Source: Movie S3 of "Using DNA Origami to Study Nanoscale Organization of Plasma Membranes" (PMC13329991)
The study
The authors insert lipid anchors carrying single-stranded DNA into the plasma membrane of living cultured mouse embryonic fibroblasts, attach flat DNA origami plates (about 60 x 60 x 6 nm) to them, and follow the plates by single-particle tracking to probe nanoscale membrane organization.

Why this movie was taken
It belongs to a comparison of origami that differ in the number or spatial arrangement of the handles that bind lipid anchors. Here the design is most likely "8-handle spread": 8 handles distributed over about 38.5 x 36 nm. The origami are labelled with streptavidin-ATTO594, so the bright spots in this single greyscale panel report origami, not cell structures. The printed clock runs from 0 to 10 s over 501 frames (about 20 ms per frame). Scale bar 10 µm.

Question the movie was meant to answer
How do origami with this handle arrangement move, if at all, on the membrane of living cells?

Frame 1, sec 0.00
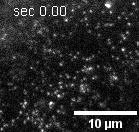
The system is the plasma membrane of a living mouse embryonic fibroblast, a fluid lipid bilayer coupled to a cortical actin meshwork beneath it. Lipid anchors inserted in the outer leaflet display DNA strands that capture flat origami plates, so each plate should ride on as many as eight anchors spread over roughly 38 nm. In other work on cell membranes, single lipids diffuse quickly but are hindered by actin-linked transmembrane proteins, which act as fences and pickets. A plate held at several separated points should feel more drag and may straddle such obstacles, so its motion tests how the membrane constrains an object of this size.

At the start, many origami are already attached, appearing as separate ATTO594 spots, each blurred by diffraction to far more than the plate's 60 nm. Their density is uneven: some stand alone, while others crowd into short rows and patches, including one about 1.5 µm across. The brightest spots probably hold several plates, aggregated or gathered at a membrane fold or endocytic site, though extra dye per plate could also contribute. The diffuse haze in one corner may be out-of-focus membrane or unbound label. Unlabelled cell edges and cortex stay invisible, and a single frame cannot tell mobile plates from trapped ones.

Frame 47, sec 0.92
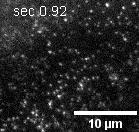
Many plates are nearly immobile on this timescale, while a minority change place, appear or vanish. The isolated plates and the short row in the cell's middle region stay within roughly 0.2-0.3 µm of where they were for most of the second. A lipid diffusing freely at about 1 µm²/s would typically travel about 2 µm in that time. Multivalent anchoring probably slows these plates, perhaps with cortical corrals or adhesion structures holding them, though sticking to the glass would look the same.

Other sites change faster. The bright site at the upper edge briefly resolves into two spots and then one dimmer spot, as if a neighbour left. Another bright spot, isolated at the right, keeps its place and brightness to 0.64 s and is gone one exposure later. A loss that abrupt fits its dyes bleaching or going dark, though detachment or a jump is possible.

The 1.5 µm patch seen at the start was probably not a stable crowd of plates. It shrinks to a small elongated spot by 0.16 s, but flares again over that same spot at 0.32-0.38 s and at 0.84-0.86 s. Repeated flaring at one place suggests label that is locally tethered or visits this membrane site again and again, rather than unbound origami simply drifting past.

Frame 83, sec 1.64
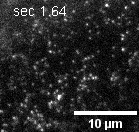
The membrane now shows two behaviours side by side: plates that stay trapped and plates that rearrange between neighbouring time points. The long-lived spots along the upper edge and in the middle-region row are still within about 0.3 µm of their 0.92 s positions, so their confinement outlasts the first second. The brightest middle-region site also keeps its place but dims near 1.40 s, then brightens again to 1.64 s, probably as other plates or dyes add to and leave a shared holding site.

In the upper right, the isolated plate that vanished at 0.66 s is back. Weak signal returns at its site from about 1.02 s and jumps to full brightness by 1.42 s, within about 0.03 µm of the old position. A new plate landing so exactly on the same point is unlikely, so the simplest reading is one held plate whose dyes went dark and recovered in steps; repeated capture at a very small holding site is the alternative.

A patch right of centre persists throughout while its internal spots reshuffle, suggesting plates moving within a confined membrane region about 1.3 µm wide, or an out-of-focus aggregate held in place.

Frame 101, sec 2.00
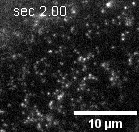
Immobile plates continue to mark fixed positions on the membrane, while other label visits them only briefly. The brightest middle-region site loses intensity in two steps, near 1.66 and 1.86 s. After the second, two spots about 0.6 µm apart are clearly resolved at 1.88-1.96 s before blurring together. That pattern fits at least two neighbouring plates with a third bleaching, going dark or leaving, better than one tightly packed cluster. The arc in the middle region and a loose ring of spots about 2 µm across, left of centre, also persist, so some plates may line the edge of an unlabelled membrane or cortical feature.

The isolated bright spot on the right, below the close pair, stays put through 1.86 s and is gone by 1.88 s. This is the site that already went dark and recovered within the first 1.5 s, so another dark interval of a held plate is more likely than detachment or a jump, though final bleaching cannot be excluded.

Meanwhile, broad faint patches appear for single time points at several places, consistent with unbound label passing above the membrane and hard to reconcile with slow, multivalently anchored plates.

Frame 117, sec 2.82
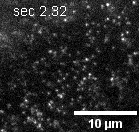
By 2.32 s on the printed clock, the membrane shows label returning to the same sites as well as lasting confinement. In the upper right, a spot occupies one site at 2.04-2.06 s, is lost at 2.10 s, shows for one exposure at 2.12 s, is dark until 2.24 s and is then back from 2.26 s onward, always within about 0.15 µm. On-off switching this fast in one place fits a plate that stayed put while its dyes blinked better than repeated departure and capture, although capture at one membrane holding site is not excluded.

The close pair at the right stays about 0.6-0.75 µm apart, and a neighbour brightens without moving, perhaps as another plate joins it or focus changes. The small cluster above the arc loses its left member, leaving one bright spot about 0.4 µm from the former right member, so either a plate shifted or a neighbour took over.

A broad patch right of centre fades and recurs in nearly the same place, so some flickering patches may be locally tethered material moving through focus.

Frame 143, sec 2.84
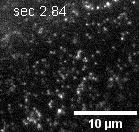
The plasma membrane still holds many plates at fixed sites, but their signals now fluctuate independently. From 2.32 to 2.84 s, the close trio at the right keeps its layout, with neighbours about 0.75-0.85 µm apart, while first one member and then another dims and recovers. Bleaching would not reverse, so dye blinking, small changes in height within the focal depth, or brief visits by other plates are more likely. The earlier brightening there therefore need not mean another plate joined. A faint isolated plate nearby stays within about 0.2 µm throughout, so it is still confined or stuck.

In the haze at the left, a bright spot occupies one site at 2.56-2.58 s and again at 2.74-2.78 s, within about 0.2 µm, and is gone by 2.84 s. Between these visits bright spots appear about 1 µm away for single exposures, so mobile label that pauses repeatedly at one site is more likely than one fixed plate blinking.

At 2.84 s, a bright 1.4 µm streak appears above the arc. It is probably several plates or passing label, because anchored plates should scarcely travel that far in one 20 ms exposure.

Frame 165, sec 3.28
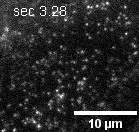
The membrane keeps anchoring some plates firmly while their neighbours rearrange within about a micrometre. The bright plate at the bend of the middle-region arc stays within about 0.1 µm throughout, yet the spots trailing from it change number and layout repeatedly and by 3.28 s form a compact patch. Local holding at individual sites, with mobile or blinking plates between them, explains this better than a rigid aggregate. The arc's other arm has faded, which weakens my suggestion that the plates trace a stable cortical edge.

The 1.4 µm streak lasts only one exposure and is gone by 2.86 s, supporting passing label or a brief coincidence of plates. The very bright spot just left of the scale bar dims sharply just as quickly but leaves weaker signal at its site, so passing label probably overlapped a held plate.

In the top right corner, a plate steady until 3.14 s disappears within one exposure. A plate about 1.5 µm away brightens slightly afterwards, but it was already in place before the loss, so no jump is needed; bleaching, a dark interval or detachment fits.

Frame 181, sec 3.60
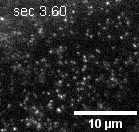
The membrane still holds individual plates tightly, while several that lit up only recently are lost one by one. In the upper-edge row, signal that first brightened at about 2.8-2.9 s now drops in separate steps: one of the left pair near 3.48 s, leaving a dimmer spot at its partner's site, and the right-hand neighbour at 3.60 s, while the rightmost, brightest plate stays. Such independent steps suggest bleaching, dye blinking or detachment of brief visitors rather than a shared membrane or focus shift.

The middle-region bend plate remains within about 0.1 µm, while the patch beside it resolves into separate spots, supporting local holding over a rigid aggregate. Below it, diffuse signal about 1 µm wide at 3.34 s is a compact bright spot at 3.44 s, absent at 3.50 s, back within about 0.4 µm at 3.54 s and gone again by 3.60 s. Weakly tethered label moving through focus could do this, as could successive visitors.

At the upper right, one plate dims as another about 1 µm away brightens, but both sites already had signal at 3.28 s, so a jump is unnecessary.

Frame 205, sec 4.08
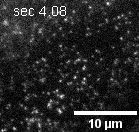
The clearest contrast now is between plates held for seconds on the membrane and bright label in the hazy corner that stops only briefly. There, a bright spot at 3.58-3.62 s lies about 2 µm from one that appears at 3.64 s, and both are visible together at 3.64-3.68 s, so they are two objects and not one fast mover. The second then keeps its place to about 0.2 µm until about 3.74 s, and a third site is occupied repeatedly from 3.80 to 3.92 s. An origami free in water, at several µm²/s, should wander about a micrometre in each 20 ms exposure, so these dwells of about 0.1 s suggest weak, short-lived tethering of label to something in the haze. Plates within and beside the haze keep their positions meanwhile.

Below the haze, an isolated plate dims in one step near 3.82 s and stays dim, within about 0.15 µm of its place. One of several dyes bleaching probably explains this, or one of two co-trapped plates leaving.

In the middle region, a row about 1.7 µm long assembles from separate spots by 4.08 s above a plate that stays put, so local rearrangement and firm holding still coexist.

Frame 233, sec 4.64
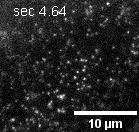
The membrane probably carries one plate that is moving sideways slowly enough to follow, alongside plates that remain held. In the upper right, a bright spot at 4.18 s lies progressively lower at 4.26, 4.36, 4.46 and 4.54 s, in steps of about 0.2-0.3 µm and roughly 0.85 µm in all, and is not evident at 4.64 s. If these are one plate, its diffusion coefficient is about 0.15-0.5 µm²/s, slow for a free lipid but plausible for an origami dragged by several anchors. Its crowded surroundings keep reshuffling, so mistaken identity remains possible.

Just below, an isolated bright plate stays within about 0.2 µm through 4.36 s and is absent from 4.46 s onward. A neighbour about 1.5 µm away flickers in place and a fainter plate stays within about 0.1 µm, so a general focus shift is unlikely; bleaching or detachment fits better.

The 1.7 µm middle-region row soon breaks up, suggesting a brief coincidence of mobile or blinking plates.

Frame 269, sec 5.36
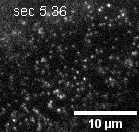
The membrane keeps some plates almost motionless, while the signal of one long-held site shifts slightly as it brightens. The brightest upper-edge spot holds through 4.88 s, lies about 0.2 µm lower from 4.94 s, and by 5.36 s is about 0.3 µm from its starting place. Two plates in the central group stay within about 0.1 µm throughout, which rules out drift of the whole field. Hop diffusion of one plate would not make it brighter, yet the peak brightens by about a fifth in the same step. A second, unresolved plate or dye lighting up beside the first is therefore at least as likely as a hop.

A third central plate goes dark after 5.12 s and is back within about 0.1 µm by 5.26 s, which favours blinking of a held plate over departure and recapture. Another, steady until 4.94 s, is gone one exposure later and stays undetected, while a weaker neighbour about 0.4 µm away remains; bleaching, a long dark interval or detachment fits. The steady plate to their left disappears just after 5.32 s, too late to tell blinking from loss.

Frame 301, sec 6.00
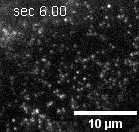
The membrane continues to hold many plates in place, and most of what changes is which plates remain visible and how bright they are. Two central plates stay within about 0.1 µm, and the brightest upper-edge plate stays within about 0.15 µm, so whatever shifted its signal near 4.9 s has not continued. Its neighbour about 1.6 µm away, which lit up only near 4.9 s, is lost in one step at about 5.54 s. Bleaching, a dark interval or detachment of a brief visitor would each fit.

At the lower left, the upper of two isolated plates goes fully dark from about 5.50 to 5.64 s and returns within about 0.1 µm at full brightness, as a held plate whose dyes blink would do.

Just left of the scale bar, one site dims by 5.58 s while a neighbour about 0.8 µm away becomes the brighter. Both remain, so no plate needs to have moved. The elongated cluster nearby changes shape within about 0.5 µm, as plates sharing a confined area or a pivoting aggregate would. Beside it, a diffuse patch about 1.5 µm wide appears at 5.78 s and is gone by 5.90 s, probably out-of-focus label passing above. A streak about 2.4 µm long in the hazy corner at 5.90 s is too long for one anchored plate's motion during an exposure, so several labels are likelier.

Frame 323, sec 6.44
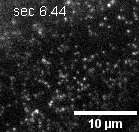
The membrane still holds plates at separate sites, and two that had been steady fade abruptly while their neighbours remain. One of the two long-held central plates dims in one step near 6.12 s but is still detectable, weaker, at its site at 6.44 s, as when one of several dyes is lost; the other stays within about 0.1 µm. At the lower left, the upper of two isolated plates is present at 6.24 s and dark from 6.26 s onward. Separate timing argues against a shared focus shift. The lower-left plate already went dark and returned in place near 5.5-5.6 s, so another blink is the likeliest reading for it, with bleaching or detachment still possible.

About 1 µm below the surviving central plate, a spot is clear by 6.22 s and then keeps its place through 6.44 s. It could be a newly captured plate, but weak signal there at 6.00 s makes blinking or a focus change equally possible.

In the hazy corner, a very bright streak at 6.08 s is gone by 6.14 s, again suggesting label passing above the membrane.

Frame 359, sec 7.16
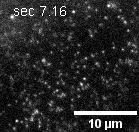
The membrane still holds plates for over half a second at a time, and one apparent loss was only an interval of darkness. At the lower left, the upper isolated plate relights at 6.50 s near its old place and stays lit to about 7.00 s while it creeps sideways by about 0.2 µm. It is dark at 7.02-7.08 s and then reappears about 0.1 µm farther along the same path, about 0.3 µm in all by 7.16 s. Because its position continues smoothly across the gap, one slowly moving plate whose dyes blink explains this much better than departure and recapture. Holding here is therefore not complete: the plate moves, but far more slowly than a free lipid.

The spot below the surviving central plate keeps its place while its brightness fluctuates, so it is a lasting holding site. Left of centre, two plates about 0.75 µm apart in a row stay within about 0.15 µm, perhaps held along a cortical or membrane feature.

Right of centre, broad signals lie about 2 µm apart at 6.56 and 6.68 s, then a spot stays put near the second from 6.80 s. Free label may have been captured, but weak signal already there at 6.44 s leaves this uncertain.

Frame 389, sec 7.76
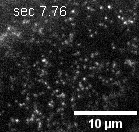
Most plates remain held by the membrane, and two apparent micrometre hops are really exchanges between separate plates. Below the dark area at the right, one plate stays within about 0.1 µm throughout. To the left of the dark-area plate, a spot keeps its place to about 0.15 µm through 7.62 s and then vanishes; a spot about 1 µm away is visible from 7.58 s, while the first is still lit. Beside the brightest upper-edge plate, one spot is last seen at 7.62 s and another, about 0.9-1 µm away, is already present at 7.60 s. In both places the two spots are visible together for two or three exposures, so one plate goes dark, bleaches or leaves while a different one lights up or arrives.

About 1.5 µm to the right of the dark-area plate, a neighbour is lit only until 7.30 s. It occupies the same site as the isolated plate that switched on and off during the first two seconds, to within about 0.05 µm, so one held plate with long dark intervals is the simplest explanation; recapture at the same small site is the alternative. The bright streaks in the hazy corner at 7.76 s probably add more passing label.

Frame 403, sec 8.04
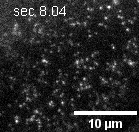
The membrane keeps its firmest plates in place while weaker or shorter holding shows beside them. The bright left-of-centre site stays resolved into two spots about 0.5 µm apart with constant orientation, and the lower-left plate and brightest upper-edge plate remain within about 0.1-0.2 µm, so this confinement persists while neighbours change.

About 3 µm from that pair, weak signal condenses into a bright spot at 7.86-7.92 s, spreads at 7.94 s and is faint afterward, all within about 0.4 µm. Left of the scale bar, a much brighter spot appears over weak lasting signal at 7.92 s, shifts by about 0.4-0.5 µm by 8.00 s and is gone by 8.04 s. Free label should wander farther in 0.1 s, so brief tethering or capture of label is more likely in both places.

Beside the clock, a plate steady through 7.86 s is gone by 7.90 s. Signal then brightens about 2-3 µm below it, too far to assume one moving plate; bleaching or detachment plus other plates fits better.

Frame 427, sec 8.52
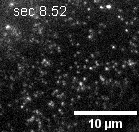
The membrane keeps most of its held plates in place, but two of the longest-held ones go dark. The lower-left plate and an isolated plate below the upper-edge row both keep their positions through 8.44 s and are not evident at 8.52 s. Their neighbours stay sharp, so a focus shift is unlikely. The lower-left plate has gone dark and recovered in place several times before, so blinking is likely for it; bleaching or detachment remains possible for both.

The isolated plate in the dark area is dim at 8.12-8.20 s and brightens in a step by 8.28 s without moving, again favouring a held plate that blinks. A central plate flares at 8.36 s and is back near its former brightness by 8.44 s, still within about 0.15 µm of its place, probably as another plate or free label briefly overlapped it. Its left neighbour, about 1 µm away, has dimmed by 8.44 s.

To the right, a spot brightens from 8.36 s and then holds. A diffuse patch lay about 0.6 µm away at 8.20 s, so captured label is possible, but weak earlier signal makes blinking equally plausible.

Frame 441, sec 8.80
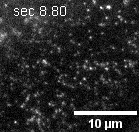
The membrane still holds its steadiest plates, and both recent losses were only temporary. The plate below the upper-edge row relights at about 8.54 s and the lower-left plate by 8.60 s, each within about 0.15 µm of its old place after roughly 0.1 s of darkness. Blinking of held plates is the simplest reading, since two departures followed by two exact recaptures would be a coincidence. The two bright plates of the central row stay within about 0.1 µm, while the dark-area plate fluctuates and dims in place.

About 1.5 µm left of another steady central plate, a bright patch flares at 8.70 s over a weak, lasting spot and is gone by 8.76 s, probably label passing over a held plate.

In the hazy corner, a bright spot stays within about 0.1-0.2 µm from 8.60 to 8.66 s, then vanishes. Free label should typically wander about a micrometre or more, so brief tethering is plausible, as at the earlier dwells in this haze.

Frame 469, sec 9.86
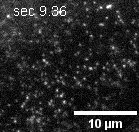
By 9.36 s on the printed clock, the membrane still holds its steadiest plates. The close pair left of centre stays about 0.5 µm apart at constant orientation. The lower-left plate and brightest central-row plate remain within about 0.1-0.15 µm. Another central plate keeps its place but dims in one step near 9.3 s, as partial bleaching or blinking would do.

In the hazy corner, a bright spot is present for one exposure at 9.26 s, nothing bright is seen near it from 9.28 to 9.34 s, and another spot shows about 0.7 µm away at 9.36 s. With that gap the two cannot be joined into a path, so separate visits of unbound or briefly tethered label are the safer reading.

In the dark area, a flash at 8.98 s lasts one exposure over a weak, lasting spot, suggesting brief overlap by passing label. To its lower right, another plate brightens at 9.18 s, dims and recovers in place, again fitting blinking or changes in focus.

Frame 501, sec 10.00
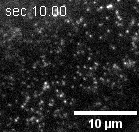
Over the last 0.64 s, the membrane still holds most plates, with slow movement of a few beside them. A plate above the central row creeps by about 0.4 µm between 9.60 and 10.00 s, in many small steps and at steady brightness, while its neighbours stay put. That is gradual drift or slow diffusion within a loosely held area, not a single hop between confined regions. At the upper right, a plate brightens by 9.46 s and keeps its place to about 0.1 µm, through capture or recovery from blinking.

In the hazy corner, bright label holds one place at 9.42-9.50 s, dims twice near 9.54 and 9.64 s, and between 9.56 and 9.76 s shifts by about 0.2 µm per exposure (very roughly 0.5 µm²/s). It vanishes abruptly at 9.78 s while still at its brightest. This is too slow for an origami free in water, so label or an aggregate loosely tethered to membrane and moving through focus is probable. The left-of-centre pair also drops sharply near 9.8 s.

Across 10 s, confinement dominates, but whether the cortex, multivalent anchoring or sticking to glass causes it remains unresolved.

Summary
Lipid anchors in the fibroblast's outer leaflet hold DNA origami plates, so each ATTO594 spot reports how one or a few plates are carried or held by the membrane. Confinement dominated. The plate at the arc's bend and the dark-area plate can be followed at nearly fixed sites from 0.00 to 10.00 s. Between these immobile plates and truly mobile ones lies a broad class that creeps: plates followed for at least 2 s scatter about 0.14 µm (median) around their mean position, and some shift 0.3-0.9 µm over several seconds.

Much of the visible turnover is probably dyes switching, not plates moving. An isolated plate at the right is lit at 0-0.64, 1.02-1.86, 6.54-6.78 and 7.14-7.30 s within about 0.05 µm, and the lower-left plate goes dark and relights at least four times (5.50, 6.26, 7.02 and 8.46 s). About a quarter of the brighter plates that vanish relight within 3 s, typically about 0.05 µm away. The number of spots per frame hardly changes over 10 s (about 111 to 107), so there is little net bleaching or loss.

A minority moved: one spot crept about 0.85 µm between 4.20 and 4.54 s, and another about 0.4 µm between 9.60 and 10.00 s. Brief flashes and streaks, many in the hazy corner, are best explained by unbound label, which sometimes dwells there for about 0.1 s and so is probably weakly tethered at times. Membrane obstacles, multivalent drag or adhesion to glass could each cause the holding; cortex and glass contacts are not visible here.

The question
The movie answers this fairly clearly for this design: most visible plates are immobile or move very slowly. The steadiest have an effective diffusion coefficient below roughly 0.001 µm²/s, and the plates that can be followed for 3 s or more average about 0.004-0.01 µm²/s over 1-2 s. Few show sustained diffusion near 0.3 µm²/s or faster, although simulated spots moving that fast, added to the same frames, would have been found. Slower motion, near 0.05-0.15 µm²/s, would be hard to separate from confinement, and dim or blurred label would be missed. The sharp shift of the upper-edge spot at 4.9 s came with a rise in brightness, and the apparent micrometre hops near 7.6 s involve pairs of spots visible together, so clear hops are not demonstrated.

Only about 1% of displacements over 0.1 s exceed 0.3 µm here. In the paper's first movie, from its anchor comparison, about 28% do, so origami can move freely in this kind of preparation. The next movie in file order, from the same handle comparison, looks almost the same as this one (also about 1%). The design shown is itself inferred, and these are single cells with different spot densities, so the movie cannot show that handle spread causes the immobility.

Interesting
First, a diffuse patch about 1.5 µm wide near the right edge is weak and variable in the first 4 s and then brightens gradually from about 4.5 s to the end, while a similar patch right of centre fades from 1 to 7 s. Slow change over seconds suggests membrane, such as a ruffle or an uneven cell surface, moving through focus, or gradual accumulation, more than capture of one aggregate. My confidence in the slow change is high, in its cause low. A membrane dye and axial imaging would test this.

Second, slowly creeping plates show no common direction with neighbours 0.3-2 µm away, and the field itself does not drift. This argues against local cortical flow carrying them together and favours independent slow movement of each plate or its own anchorage, with moderate confidence. Labelled actin and latrunculin treatment would test whether the cortex sets this slow motion.

Third, signal repeatedly returns to the same sites, often to within 0.05 µm. Blinking is likelier than recapture at membrane traps, especially at the lower left, where a slowly moving plate's position continues smoothly across a dark interval. Two-colour plates, photostable dyes and washing out free label would distinguish them; anchor-free origami on cells and bare glass would reveal nonspecific sticking.

